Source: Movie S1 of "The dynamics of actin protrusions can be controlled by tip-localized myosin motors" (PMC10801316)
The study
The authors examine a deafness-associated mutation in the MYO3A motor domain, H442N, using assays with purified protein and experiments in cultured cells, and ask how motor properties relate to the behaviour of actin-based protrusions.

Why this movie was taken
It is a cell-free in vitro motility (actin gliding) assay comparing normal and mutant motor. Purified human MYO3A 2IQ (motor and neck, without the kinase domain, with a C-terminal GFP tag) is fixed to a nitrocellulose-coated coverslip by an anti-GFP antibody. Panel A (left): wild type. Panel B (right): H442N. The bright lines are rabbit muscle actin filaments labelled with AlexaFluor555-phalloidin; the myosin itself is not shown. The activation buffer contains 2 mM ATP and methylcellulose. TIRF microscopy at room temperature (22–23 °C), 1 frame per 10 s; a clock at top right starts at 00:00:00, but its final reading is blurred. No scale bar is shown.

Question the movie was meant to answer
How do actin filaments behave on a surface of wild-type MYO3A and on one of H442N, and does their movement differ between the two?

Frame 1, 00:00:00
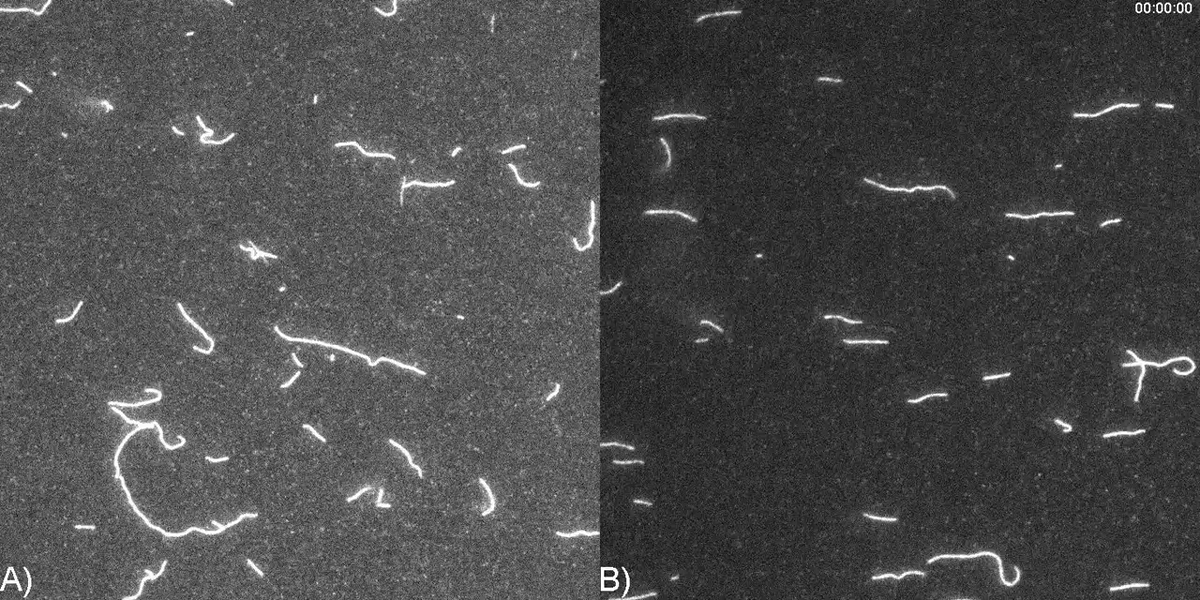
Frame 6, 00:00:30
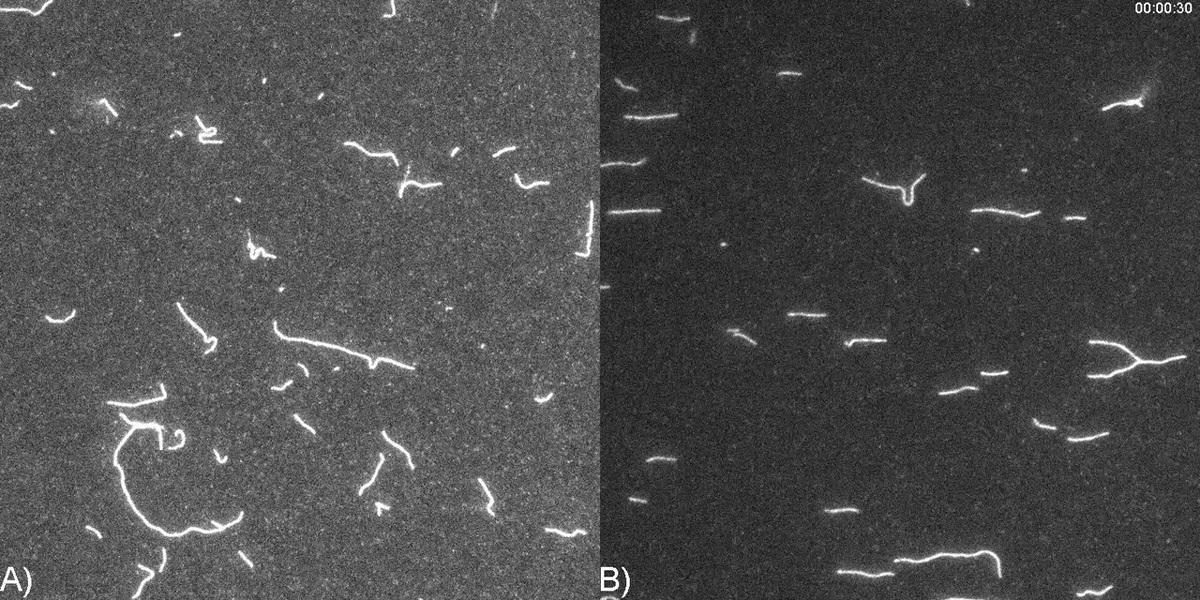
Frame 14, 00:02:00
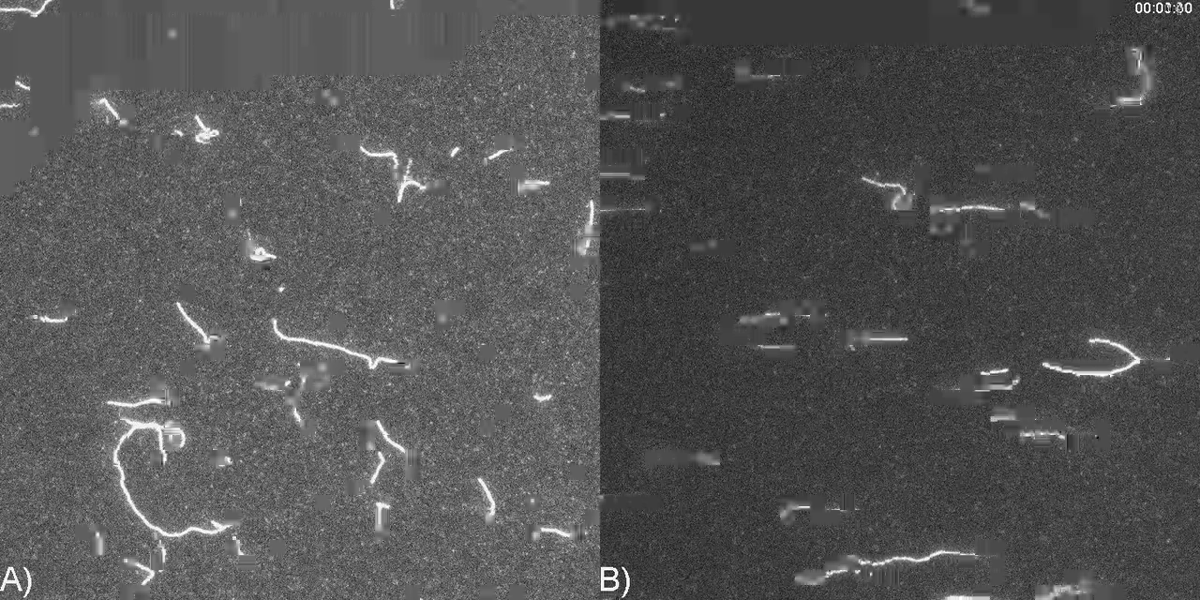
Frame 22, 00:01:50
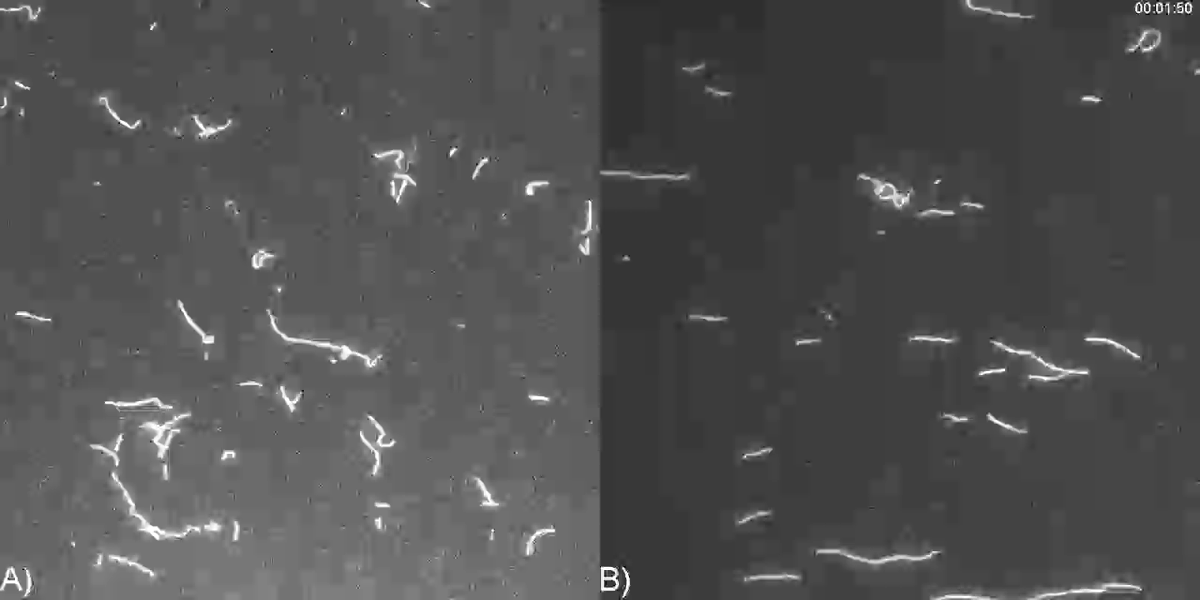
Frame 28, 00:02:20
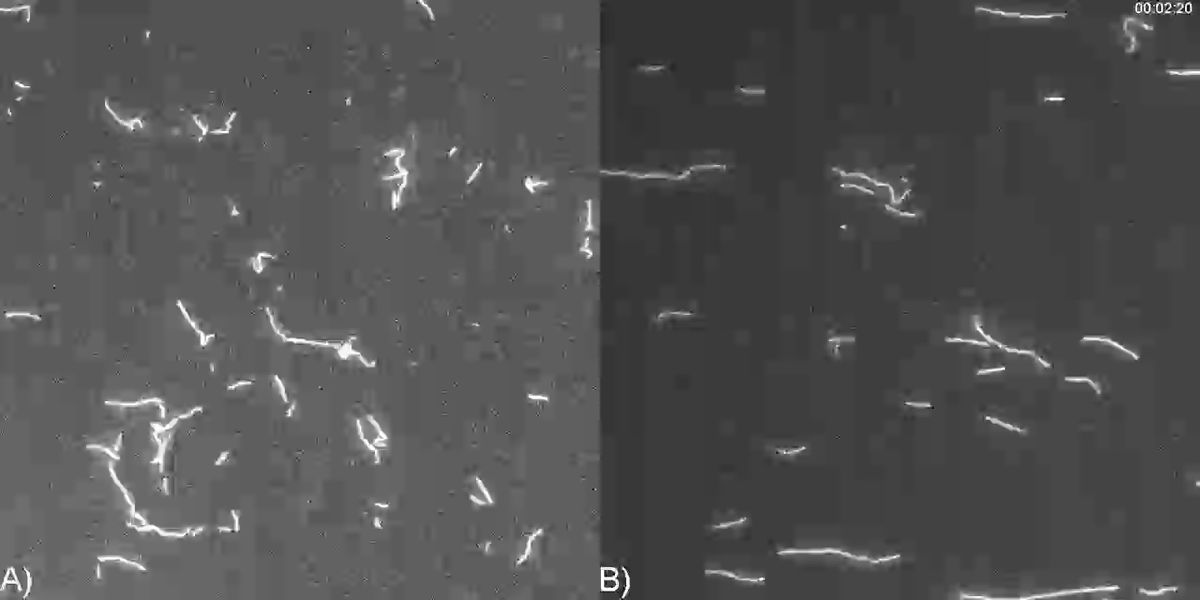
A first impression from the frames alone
Wild-type actin turns into many short pieces while H442N actin does not. Seen: traced wild-type pieces roughly double, their median length halves and the longest class nearly disappears by 06:40, while total visible length falls by only about 30%. H442N keeps a stable number and many long filaments. Established: myosin force can fragment gliding actin. Inference: wild-type heads that stay bound longer, or a larger share of inactive heads, could strain filaments until they break. It is notable that the slower motor is associated with more breakage, so fragmentation could serve as an independent readout of strong binding or dead heads. The cause is unresolved.

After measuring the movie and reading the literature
Actin breaks up on normal MYO3A, not H442N
In one pair of fields, actin filaments on the normal motor turned into about twice as many pieces over ten minutes, while those on the faster deafness-mutant motor stayed long; whether the mutation or the particular chamber is responsible is untested.

What cannot be tested comes first. There is one field per motor and no second gliding movie, so the link between breakage and the mutation is unreplicated, with no control for motor density, inactive heads, ATP or light dose.

What is seen is clear. On the normal motor, traced pieces rise from 32 to about 60 by six to seven minutes, median length falls from 56 to about 19 pixels, and filaments of at least 60 pixels fall from 13 to 3, while total length drops 27%. The mutant field stays at 22-35 pieces, with median length near 40 pixels until the last frame. Poor visibility is not the reason: the mutant panel fades at least as much, and adding the other panel's grain does not create pieces.

Individual events agree, though less cleanly than raw counts suggest. The software finds 101 lasting splits on the normal motor and 21 on the mutant. Of 21 normal-motor events drawn at random, 10 look like breaks, 2 are a crossing and 9 cannot be judged. Of all 21 mutant events none is a clear break, 3 are possible and 18 are overlaps or edge exits. Only 9 of the 101 normal-motor splits come from clean, unbranched filaments.

The likely process is ordinary: part of a filament is held, the driven part bends and snaps off. Muscle myosin fragments do the same, more so at higher density or lower ATP, and breakage at sharp turns is described as common experience. Measurement of bending at break points does not settle this: one flawed metric went against it, a cleaner one weakly supports it with six and five events.

Why the motors differ is open. Mutant filaments are straighter and move along one axis, as if aligned by flow; normal-motor filaments begin long, curved and tangled. Comparing only unbranched filaments, the normal motor still splits more often (9 of 183 against 5 of 621), also among straight ones (2 of 37 against 0 of 326). Among strongly bent ones the difference is unresolved (4 of 40 against 2 of 54). Geometry is thus unlikely to be everything, but the counts are small. Longer attachment of normal heads fits proposed faster ADP release in the mutant; the authors' argument against a duty-ratio change and their suspicion of extra mutant drag do not favour it. Spinning out dead heads does not exclude leftovers.

The text passages, Figs 2, 7, S1, S2, legends and the part of the tables shown report velocities, not breakage. I rate this a real, unreported example of a known effect; its dependence on the mutation is unproven.

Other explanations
1. Chamber geometry (contributor, about 35%). H442N filaments lie along one axis (mean |dx| 9.3, |dy| 2.2 px per 10 s; 75% of movers leftward) and are mostly straight (326 of 621 unbranched piece-frames bend <20 degrees, WT 37 of 183). WT filaments start curved, long and tangled. Splitting rises to its highest in the most bent class in both panels. Against as sole cause: straight WT pieces also split (2 of 37 against 0 of 326), but on two events.

2. Inactive heads or unequal active density (about 30%). For: stationary WT stretches. Against: both proteins were spun with actin and ATP (Fig. S2); residual inactive heads are not quantified. WT speed is the same at 0.3-1.0 uM. I did not find the density used in Movie S1.

3. H442N field refreshed from outside (real, not sufficient): at about 1.2 px/s a filament crosses 600 px in roughly the movie length. Event counts do not need residence, and show 0 clear breaks in 21 events.

4. Photodamage (about 10%): brightness falls similarly in both panels and on the side most H442N movers enter from (139 > 71); dose and focus unknown.

5. Untangling of crossed or bundled filaments: accounts for at least 2 and at most 11 of 21 sampled WT splits. It cannot by itself shorten the median to 16-20 px, but contributes early.

6. Detection or compression artefact as the whole cause: rejected by controls in a check. Small late WT pieces are near the noise.

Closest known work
Nearest, opened: PMC4995457. Same: gliding actin breaks within minutes; the leading tip slows, a kink forms, the filament breaks; mean length falls with motor density and at lower ATP; stress between force-bearing and resisting heads proposed, dead heads named as alternative. Differs: skeletal HMM, no mutation. What is left as new: only that in one pair of MYO3A fields WT actin fragments and H442N actin does not.

PMC7948409 (opened). Filament number rises and length falls by motor force alone; breaks usually at sharp turns. Differs: HMM with or without gelsolin.

PMC9719553 (opened). Over 95% of breaks follow pinning and strong bending; curvature alone rarely breaks. Differs: kinesin and microtubules.

PMC5992146 (opened). MYO3A L697W, slower and tighter-binding, in a similar assay; velocities, no breakage in the passages read. A natural test case.

PMC6494787 (opened). Dead-head removal methods.

PMC3545444 (abstract only). Myosin filaments buckle and break membrane-bound actin.

No paper found comparing breakage between MYO3A variants (searches 16, 17, 22-24, 30, 31).

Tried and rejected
- Global-background tracing: distorted by an illumination gradient around frames 22-26; replaced by local background.
- First bend measurement: went against bend-triggered breaking (17 against 40 degrees) but its control includes ends and branches. Replaced by unbranched pieces: weakly in favour, too few events.
- First hand check of WT events used the earliest 10, not a random set; replaced by 21 random events, which lowered the share of convincing breaks to 10 of 21.
- Automated H442N splits as breaks: 18 of 21 are overlaps or edge exits.
- Filopodia movie opened as control: no gliding actin.

